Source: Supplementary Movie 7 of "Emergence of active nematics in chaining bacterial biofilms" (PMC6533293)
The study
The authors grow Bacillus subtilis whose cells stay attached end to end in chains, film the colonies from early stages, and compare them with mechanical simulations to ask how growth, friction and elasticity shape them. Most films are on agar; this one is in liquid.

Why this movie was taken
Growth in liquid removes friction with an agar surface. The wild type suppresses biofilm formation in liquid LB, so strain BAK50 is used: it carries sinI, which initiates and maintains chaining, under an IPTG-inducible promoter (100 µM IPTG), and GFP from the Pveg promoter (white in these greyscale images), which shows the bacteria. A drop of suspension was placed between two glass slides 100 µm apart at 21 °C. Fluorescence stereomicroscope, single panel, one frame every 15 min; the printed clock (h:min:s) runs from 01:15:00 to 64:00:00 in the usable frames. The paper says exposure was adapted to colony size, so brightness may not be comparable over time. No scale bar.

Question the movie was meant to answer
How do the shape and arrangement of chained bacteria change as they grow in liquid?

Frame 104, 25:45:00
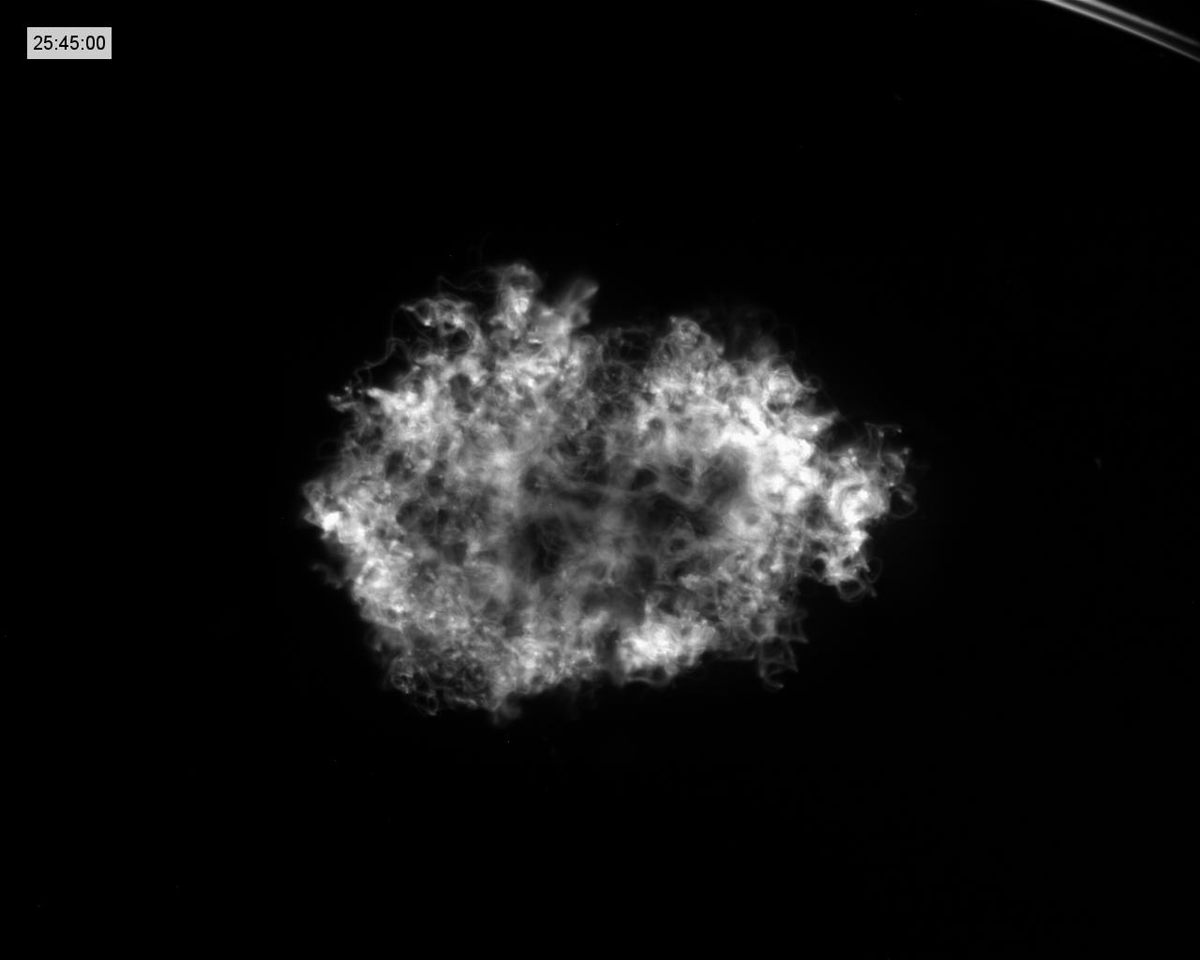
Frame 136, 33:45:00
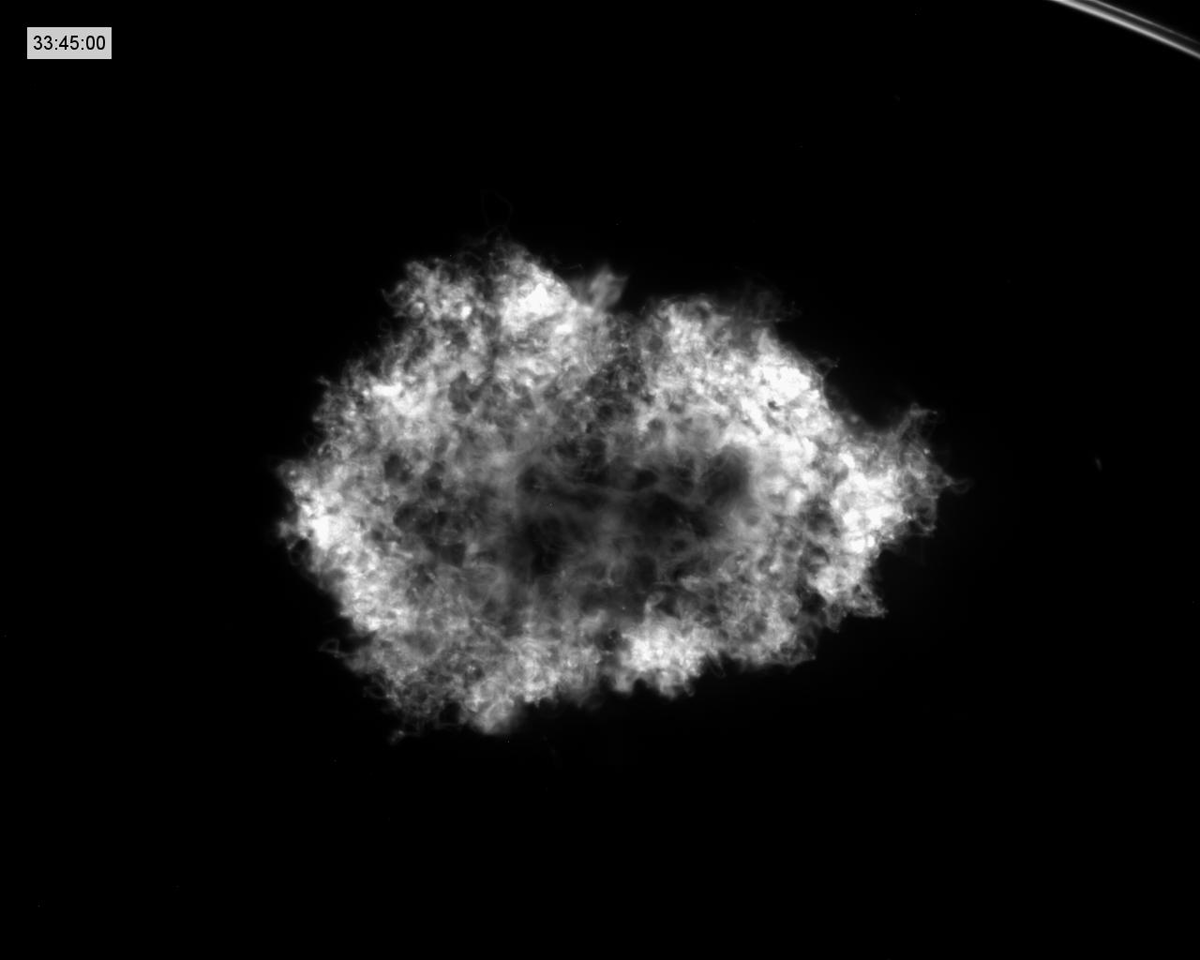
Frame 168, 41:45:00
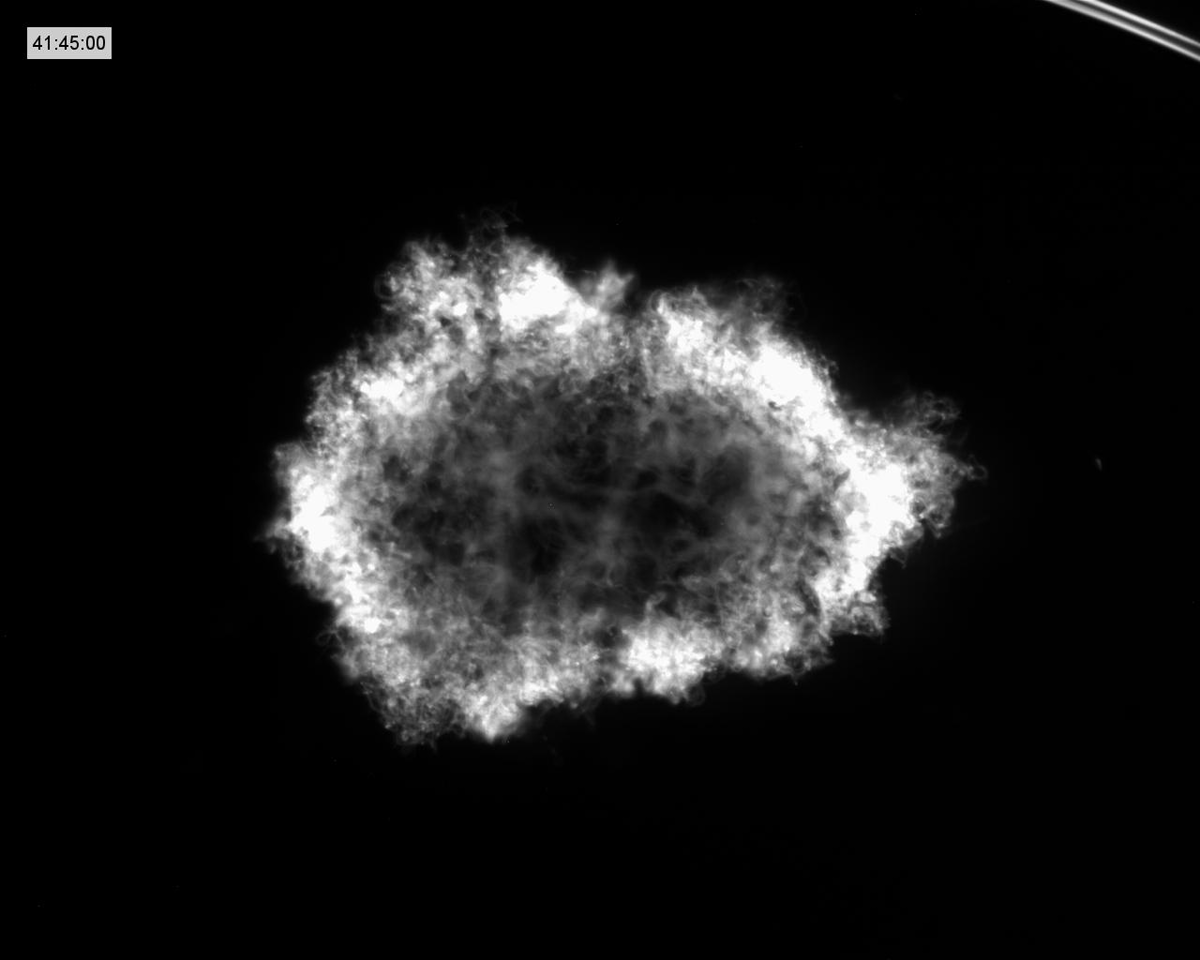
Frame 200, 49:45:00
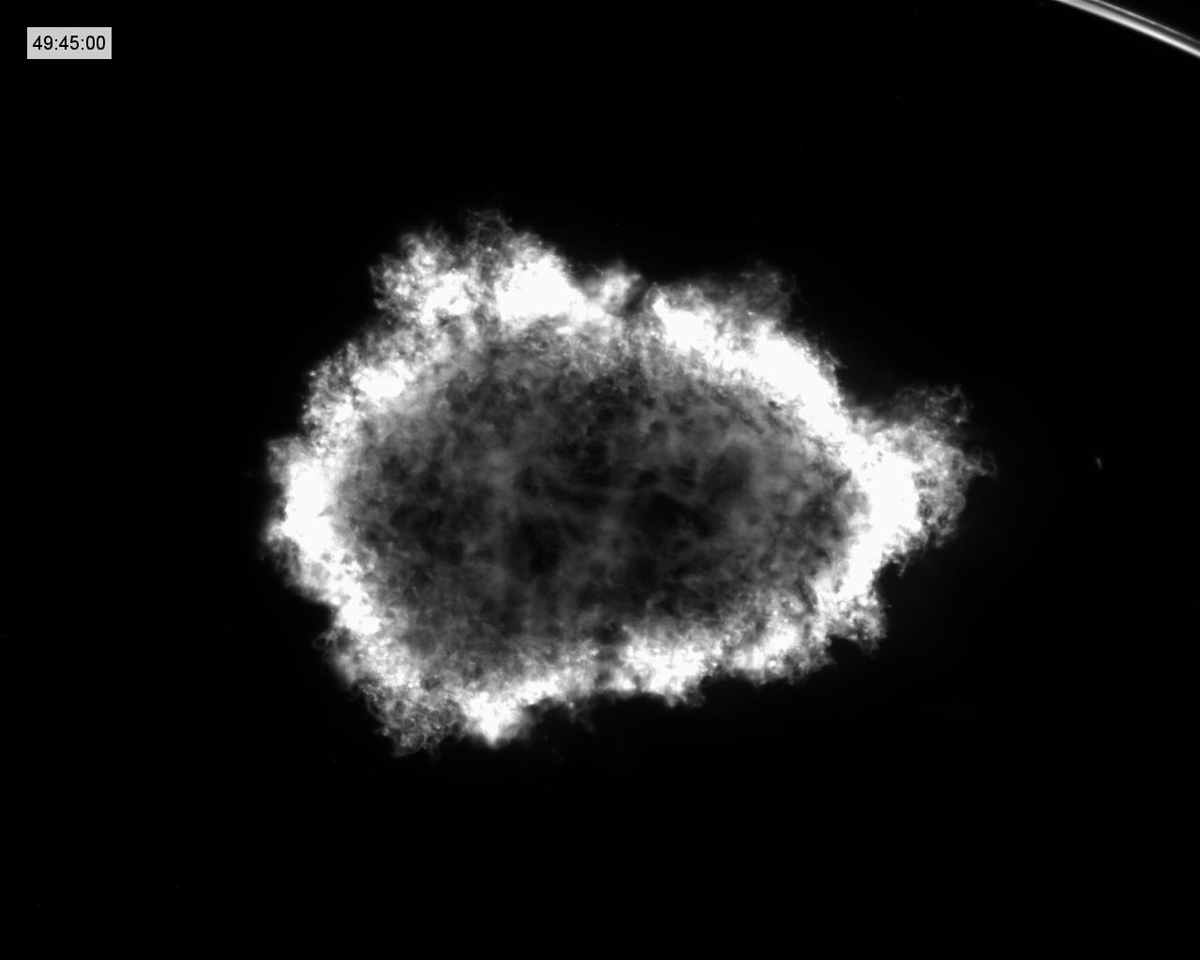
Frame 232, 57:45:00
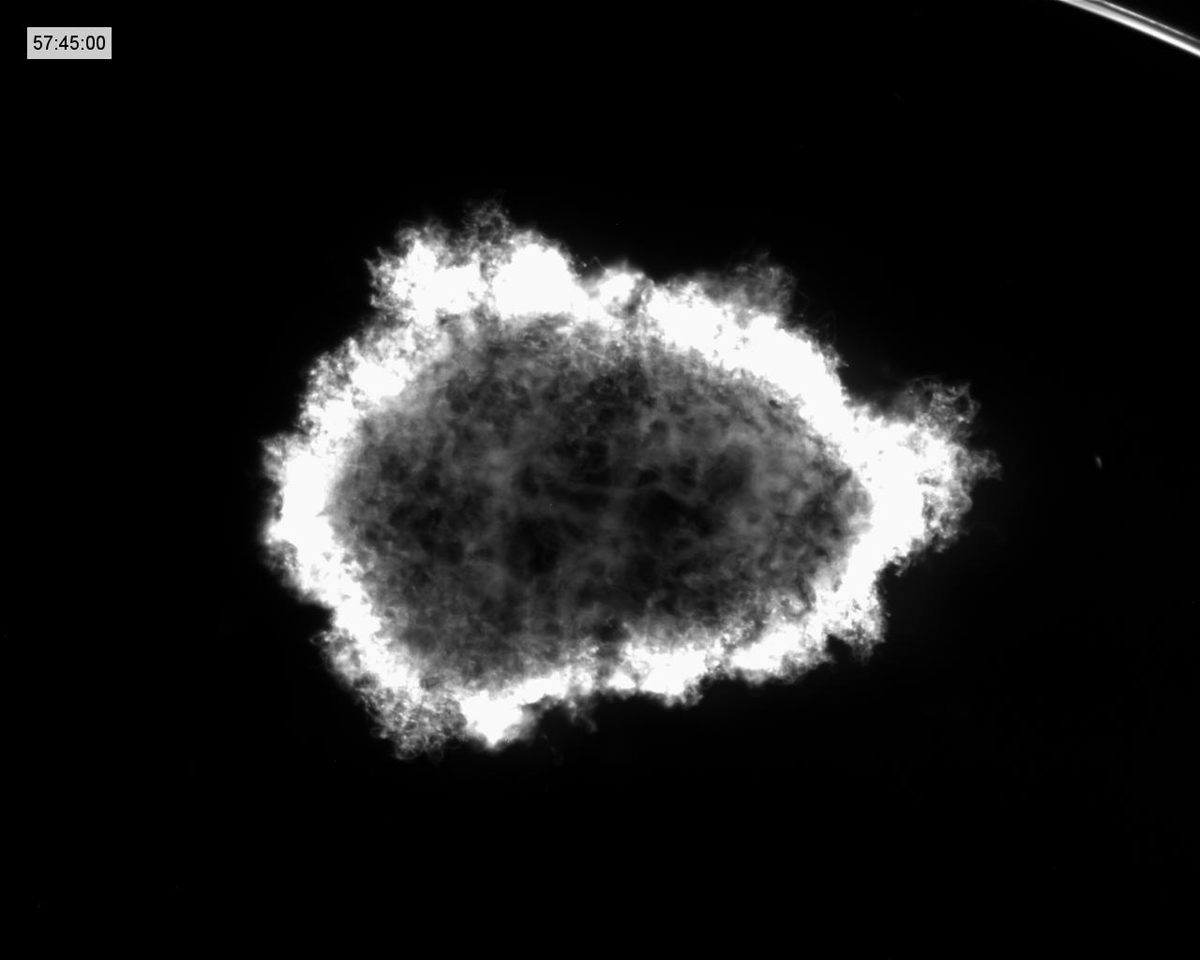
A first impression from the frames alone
A fluorescence-loss front travels outward through a motionless scaffold, then stalls and leaves an active rim of fixed depth. The frames show Pveg-GFP falling first in the deep core, then in the intermediate zone after about 36 h. The front nearly halts by about 46 h (around frame 185), while the rim keeps brightening. Bundles and pockets stay recognisable throughout, so cells have not moved away. Two features go beyond simple starvation. GFP is stable, so merely stopping synthesis in non-growing cells should hold the signal rather than lower it; active loss (degradation, acidification, bleaching, partial lysis, sporulation) is needed. The dim/bright boundary also becomes smoother than the lobed outer outline, as expected if a diffusing supply sets the depth (inference). A long-lived dim but intact core beneath an active shell would be a physiological differentiation not mentioned in the background.

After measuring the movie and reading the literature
Dimming wave crosses a still bacterial tangle, stops
In the one tangle of chained bacteria filmed this long in liquid, a wave that roughly halves the cells' glow spreads outward from the middle over about six hours, through chains that hardly move, and fades out before reaching the bright rim; why the glow is lost was not tested.

One colony, one movie: nothing here is replicated, and the cause was not tested. A tangle of chained B. subtilis in a thin liquid drop goes dim from the inside while its rim brightens. The first reader's observation holds in its core and fails in two details.

After the exposure reset at frame 74 the gain is steady to about 4%. Core signal first fades slowly; from 36 to 46 h a distinct wave follows. The fastest loss comes at 38.75 h at 160 px from the edge and 44 h at 70 px, about 16 px/h, roughly 19 um/h by the Fig. 2h bar. Within each depth bin beyond 104 px, 84-100% of pixels drop by over a fifth, and 8 of 8 sectors show loss at 100-120 px. The signal falls by a third to a half, then stays level for 18 h. Deeper than 175 px the loss is simultaneous, so travel is resolved only outside the centre. Chains stay put to about a pixel and keep their texture. Cells have not been carried away, and simple bleaching does not explain a timed wave, a plateau and a brightening rim.

The stop needs care. The wave weakens at 55-75 px depth, where new growth and haze from the bright rim could hide continued loss. The rim is not of one depth: sector medians run from 62 to 99 px, and a shrunken outline is more even. A smoother inner boundary depends on how it is drawn. The rim is thickest toward 97 deg, near the closest drop edge at about 78 deg (computed), which suggests oxygen; but loss is later, not earlier, on the bulk-liquid side, and local growth and neighbouring chains are not separable.

The reader's inference that something must remove stable GFP is reasonable. Interior starvation followed by sporulation or lysis is my best explanation, about 45%. It was tested elsewhere: a Pveg reporter is lost from the interior of agar biofilms mainly through sporulation (PMC12919038). An outward shell that halts near the edge is known for membrane voltage in gonococci (PMC9847958). Acidification and proteolysis remain possible.

The source paper prints one frame with a darker centre (Fig. 2h) and, in the passages read, does not discuss it. No other opened film reaches this stage. A new case of a known kind. A sporulation-blocked strain, or an oxygen sensor with fresh medium after 50 h, would decide the cause.

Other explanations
(1) Proteolysis of GFP in starved living cells: fits preserved structure and partial loss; against, sfGFP is stable (established knowledge). About 18%. (2) Acidification or another reversible physiological change after oxygen loss: fits a partial drop to a plateau and an outward wave that halts (compare PMC9847958); against, sfGFP is less acid-sensitive than older GFPs (established knowledge). About 15%. (3) Photobleaching or light toxicity: the paper warns of light toxicity. Bleaching alone under 3%: it does not give a timed wave, an 18 h plateau and a brightening rim under the same illumination. It may add to the slow fading before 36 h; light stress as a contributor is not excluded. No low-dose control exists. (4) Display scaling or exposure: rim rises while core falls. Under 2%. (5) Focus drift or cells leaving: texture and displacement argue against. Under 3%. (6) Optical haze and new rim growth hiding further loss, so that the stop is partly apparent: not excluded. (7) Neighbouring chains depleting one side: a second chain is in the field at 01:15 (supplied overview); not excluded as a cause of the asymmetry.

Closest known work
Nearest: PMC12919038 (opened; preprint 2026). Same: B. subtilis, Pveg reporter lost from the interior, residual core signal, vegetative edge; there shown to be mainly sporulation (a non-sporulating strain keeps signal; colonies not imaged before also lose it). Differs: millimetre agar colonies, confocal, edge band narrows steadily. Left as new: a submerged chain tangle in a 100 um gap, with a roughly 6 h wave of partial loss that fades out, in one colony. PMC9847958 (opened): in N. gonorrhoeae colonies a hyperpolarised shell moves outward and halts near the edge, shaped by oxygen; same geometry, different species, signal and scale. PMC7023499 (opened): B. subtilis agar colonies, core GFP falls faster than the periphery, less so on poor medium; no front tracking. PMC10623331 and PMC13343845: seen only in search results, not opened.

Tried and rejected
Constant rim depth: not supported; a shrunken outline does at least as well. Smoother inner boundary: depends on definition. Wholly synchronous loss, suggested by averaged curves: rejected by per-pixel timing outside the centre, but it holds deeper than about 175 px. Progressively slowing front: not seen; speed is near constant and the amplitude fades. Bleaching, display scaling, movement, defocus as main causes. Unusable references: the dust speck lies in the fading core; the dot at right was not measurable. Some block correlations in a check exceed 1 because block means were not removed; only displacements are used. Tests that could not be run: repeat colony, spore/viability/pH/oxygen reading, low light dose, fresh medium, and no tool calls remain.

